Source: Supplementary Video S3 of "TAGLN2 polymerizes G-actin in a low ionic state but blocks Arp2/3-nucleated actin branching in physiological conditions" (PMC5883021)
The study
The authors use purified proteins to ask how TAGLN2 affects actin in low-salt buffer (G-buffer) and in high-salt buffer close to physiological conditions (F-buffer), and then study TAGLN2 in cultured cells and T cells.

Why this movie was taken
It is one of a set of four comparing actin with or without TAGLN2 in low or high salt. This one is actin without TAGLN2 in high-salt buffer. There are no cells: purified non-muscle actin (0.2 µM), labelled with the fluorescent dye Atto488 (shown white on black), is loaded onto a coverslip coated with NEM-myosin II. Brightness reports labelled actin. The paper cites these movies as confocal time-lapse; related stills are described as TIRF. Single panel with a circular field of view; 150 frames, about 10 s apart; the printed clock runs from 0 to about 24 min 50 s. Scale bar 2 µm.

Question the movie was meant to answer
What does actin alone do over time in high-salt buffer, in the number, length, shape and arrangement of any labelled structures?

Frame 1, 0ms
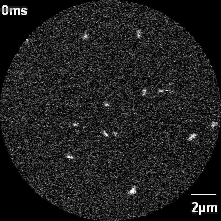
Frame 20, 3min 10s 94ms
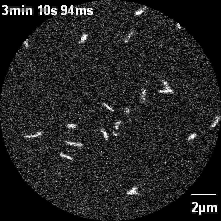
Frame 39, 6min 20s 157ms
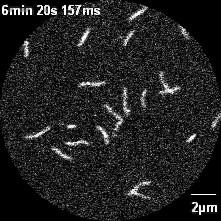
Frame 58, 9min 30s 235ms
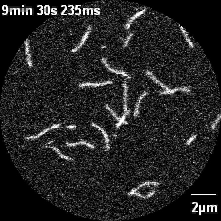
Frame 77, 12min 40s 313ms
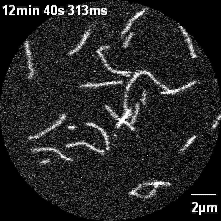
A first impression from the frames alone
Individual filament ends seem to elongate faster late in the movie than early. Seen: the clearest ends grew about 0.2-0.3 µm per minute until about 13 min, but several late ends grew about 0.4 µm per minute after about 19 min. Total visible filament also rose faster in the second half. Established: with a fixed monomer pool the barbed-end rate should stay constant or fall. More filaments can explain faster total growth, but not a faster rate per end. Inference: effective monomer concentration may rise (evaporation, slow mixing or flow into the field, surface release), the sample may warm, monomers may exchange Ca for Mg, or unlabelled or dark actin may be used up. The late ends were picked because they were easy to follow, so selection bias is a serious alternative.

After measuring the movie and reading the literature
Actin filament tips grow faster late on
In a 25-minute film of purified actin, the filament tips that could be measured late grew about one and a half times as fast as those measured early, perhaps because the tiny sample slowly changed (for example by drying), which was not recorded.

Actin filaments lengthen by adding monomers at their ends, and the fast (barbed) end should advance at a rate set by free monomer. In a closed sample that rate should hold or fall. The first reader suspected that ends in this movie of actin alone sped up, but feared having picked easy ones.

First, what is missing: no monomer, temperature, pH or evaporation record exists, so the cause cannot be tested here. The only proxy, background light, fell instead of rising.

What is seen: ends measured late are faster. Along 28 drawn paths, 15 late segments averaged 0.33 µm/min against 0.20 for 11 early ones, with no overlap. An automatic reading of when each pixel lights up agrees: 0.23 for 5 early fronts, 0.37 for 13 late ones. Simulated filaments of constant speed gave a flat result. Hand-picking is therefore not the explanation.

Whether each single end accelerates is less clear. Seven of nine paths measured twice rose, but only four of six after removing crowded ones; 15 of 23 long segments accelerated and 5 significantly slowed. Three long early tracks stayed about constant, so most of the rise comes after about frame 75-110. The pooled trend within paths is positive (p=2e-5). Late ends on old paths were as fast as those on newer ones, which argues for a change in the solution and against newer filaments being faster.

The rise recurs, at about 30%, in two of five other movies, S2 and S4, which contain TAGLN2. With Arp2/3, in S5 and S6, rates fall, plausibly because many filaments consume monomer (inference). S1 has no filaments.

My preferred explanation is sample drift, evaporation first. The Methods put 10 µL on a coverglass and mention no seal. Published constants on the same tether place the growth threshold near 0.15 µM (PMC4375888), and 0.2 µM is used. So close to threshold, about 22% more monomer gives the 1.5-fold rise. Warming, acidification, slow mixing and a changing mixture of ends remain open.

The paper does not report rate over time; Fig. 3e uses this movie's 0 and 6 min stills to count seeds. The nearest paper opened describes constant barbed-end velocity with occasional pauses. What is left as new is only a within-recording rise in typical speed, which known kinetics would explain if concentration drifts. A sealed or flow-fed chamber with logged temperature would decide. The biological interest is low; the practical caution is that late lengths in such drops may reflect a changing growth rate.

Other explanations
1. Mixture of ends (more slow, paused or pointed ends early; ends with different fixed speeds sampled at different times): about 20%. For: single-end acceleration is inconsistent (4 of 6 clean pairs; 15 of 23 segments); slow ends exist (ring 0.12-0.14, 4Cdn 0.085-0.155); occasional barbed-end pauses on NEM-myosin are published. Against: no overlap after leaving those out, and 3D, 4Dup, 5R and 2L rise on their own paths.
2. Warming: about 10%. A thin drop should warm within minutes; slow stage heating is not excluded.
3. Acidification by glucose oxidase in weak imidazole buffer: about 10%, untested.
4. Slow mixing in methylcellulose or surface release of actin: about 10%, untested.
5. Hand-picking by the first reader: below 5%; the automatic fronts agree.
6. Measurement artefact (timing, end-of-movie bias, foreshortening): about 5%; regular clock, flat simulation, opposite trend in S5/S6.
7. Using up unlabelled or dark actin: little support; line brightness was similar early and late in nine spot checks.

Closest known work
Nearest: PMC4375888 (eLife 2015; opened by passage search). Same: single filaments on NEM-myosin by TIRF, barbed-end rate against concentration, occasional pauses. Differs: barbed ends there grew at constant velocity apart from pauses. Left as new: only the rise of the typical end speed within a recording.
PMC10216264 (Biomolecules 2023; opened by passage search): steady growth to about 7 min in a flow cell at 1 µM; PEG raises the rate up to 1.7-fold between samples, not within one.
PMC7147791 (PLoS One 2020; abstract only): an evaporating, heated droplet drives tubulin polymerization; different polymer and concentration.
Nine searches found no report of a within-movie rise in actin end speed.

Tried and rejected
A contiguous-threshold tip tracker on S2/S4 jumped at crossings and rearrangements; only clean kymographs were used. Skeleton length per filament was dropped because bundles and crossings hide ends. Background as a monomer gauge went against the preferred reading and is weak because of bleaching, focus and unknown offset. The strong claim that each end accelerates was tested and dropped (22 of 38 half-segment comparisons, 15 of 23 long segments, 4 of 6 clean pairs).

